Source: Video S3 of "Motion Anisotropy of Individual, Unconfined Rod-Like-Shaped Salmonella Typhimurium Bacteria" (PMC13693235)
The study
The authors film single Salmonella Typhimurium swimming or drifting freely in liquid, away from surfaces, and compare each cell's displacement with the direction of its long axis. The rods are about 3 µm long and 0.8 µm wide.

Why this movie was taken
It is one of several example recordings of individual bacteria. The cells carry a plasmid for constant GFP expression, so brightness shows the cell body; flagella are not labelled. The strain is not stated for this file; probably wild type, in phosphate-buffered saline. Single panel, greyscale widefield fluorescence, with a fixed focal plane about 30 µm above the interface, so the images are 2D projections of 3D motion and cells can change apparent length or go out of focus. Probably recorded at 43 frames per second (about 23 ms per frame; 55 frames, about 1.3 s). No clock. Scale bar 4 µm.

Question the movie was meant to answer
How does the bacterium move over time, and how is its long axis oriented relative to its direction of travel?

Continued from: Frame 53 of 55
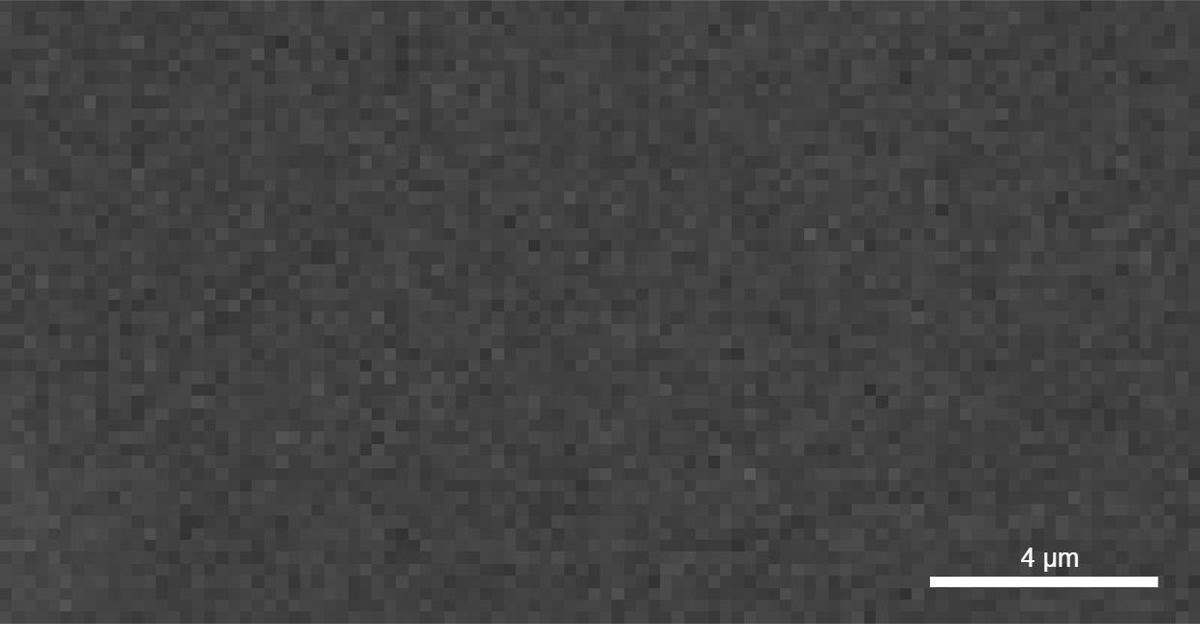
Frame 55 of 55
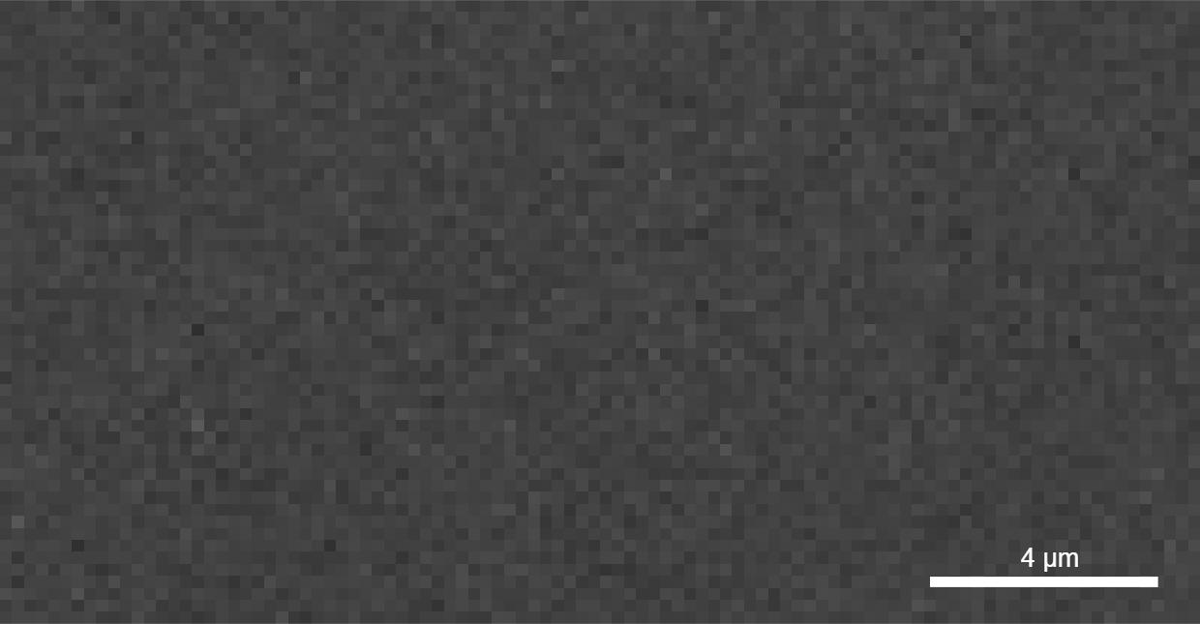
The bacterium has now left the detectable volume, probably carried on by its flagella through depth, past the field edge, or both. Its last GFP trace at the edge weakens over 23 ms and is lost in the background noise by the next frame. The departure has run for about 160 ms without a return to focus, which further favours sustained travel over another turn of a helical path. No cell remains to give a speed or axis angle.

Across the movie, this cell often moved at roughly 16–46 µm/s in projection, far beyond thermal drift, while its visible axis ranged from nearly along its path to nearly across it. A rod wobbling around off-axis flagellar thrust explains this best. However, depth motion distorts the projected angles, the wobble rate stays unresolved at this sampling, and without labelled flagella brief bundle disturbances cannot be ruled out.

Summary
A Salmonella cell swims by rotating helical flagella whose bundle pushes the body while the body counter-rotates. Only the GFP-filled body is visible here, so thrust is inferred. The main cell entered as a blur, was sharp by about 0.23 s and crossed the field, usually at a projected 16–46 µm/s, far beyond thermal drift. A second bacterium came into focus near it at about 0.25–0.28 s and left by about 0.47 s, mostly on a different heading, so shared flow cannot explain both motions. From about 0.42 to 0.56 s the main cell barely advanced sideways while its axis kept turning. It then set off roughly at right angles to its earlier course, while a faint haze at another edge, probably a third, defocused cell, came and went. The swerving course later bent again, with its fastest near-straight run around 0.95–1.0 s. From about 1.1 s the cell defocused steadily and was gone by 1.26 s. Large axis swings between frames fit a rod wobbling around off-axis thrust, probably along a helical path in depth, although brief bundle disturbances remain possible.

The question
The movie answers this partly. The bacterium travels along a net directed but swerving course, in fast and slow steps, and its visible axis is not locked to that course. It lies 70–90° off its step in frames 14, 16, 29 and 33, within about 20° of travel in frame 42 and during the first fast step before frame 44, about 30° off at frame 44 and 40–45° off at frame 46. Over the readable steps the angle between axis and step averages about 35–40°, only slightly below the 45° expected with no alignment. From frame 15 to 29 the cell advances about 3.6 µm net, and from 29 to 44 about 7.5 µm, so broadside poses do not mean that propulsion has stopped. True three-dimensional angles cannot be recovered, and frames 1–8 and 51–55 are too defocused to help.

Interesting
1. Axis swings of 60–90° between successive frames recur while the cell advances. A bundle pushing off the body axis, known to make Salmonella bodies wobble [PMC6126814], could cause them. I am fairly confident of wobble but not of its rate: the axis shows no repeat period here, and near-end-on views come 45–140 ms apart. In another cell from the same study, filmed at about 250 frames per second, the axis turns smoothly from frame to frame but keeps little memory after about 24 ms, so 43 frames per second probably undersamples the turning. Faster filming with labelled flagella, comparing smooth-swimming and flagella-less mutants, would test the cause.

2. Sideways advance nearly stopped for about 0.14 s while the body still turned, and the course changed by roughly 90° in projection. The duration is close to that of E. coli tumbles, about 0.1 s [PMC8291660], but a steep stretch of swimming could look the same, and the course later turned about as far without a pause. Three-dimensional tracking of labelled bundles, or a *cheY* mutant that rarely tumbles, would separate them.

3. The main rod's measured images never reached 3 µm; the longest reasonably focused one was about 2.2 µm, and the second cell's sharp images stayed near 1.9 µm. Persistent tilt is likely, but a shorter cell would change its drag anisotropy and wobble. I am unsure. Measuring lengths of settled cells from the same culture, plus three-dimensional imaging of swimmers, would decide.

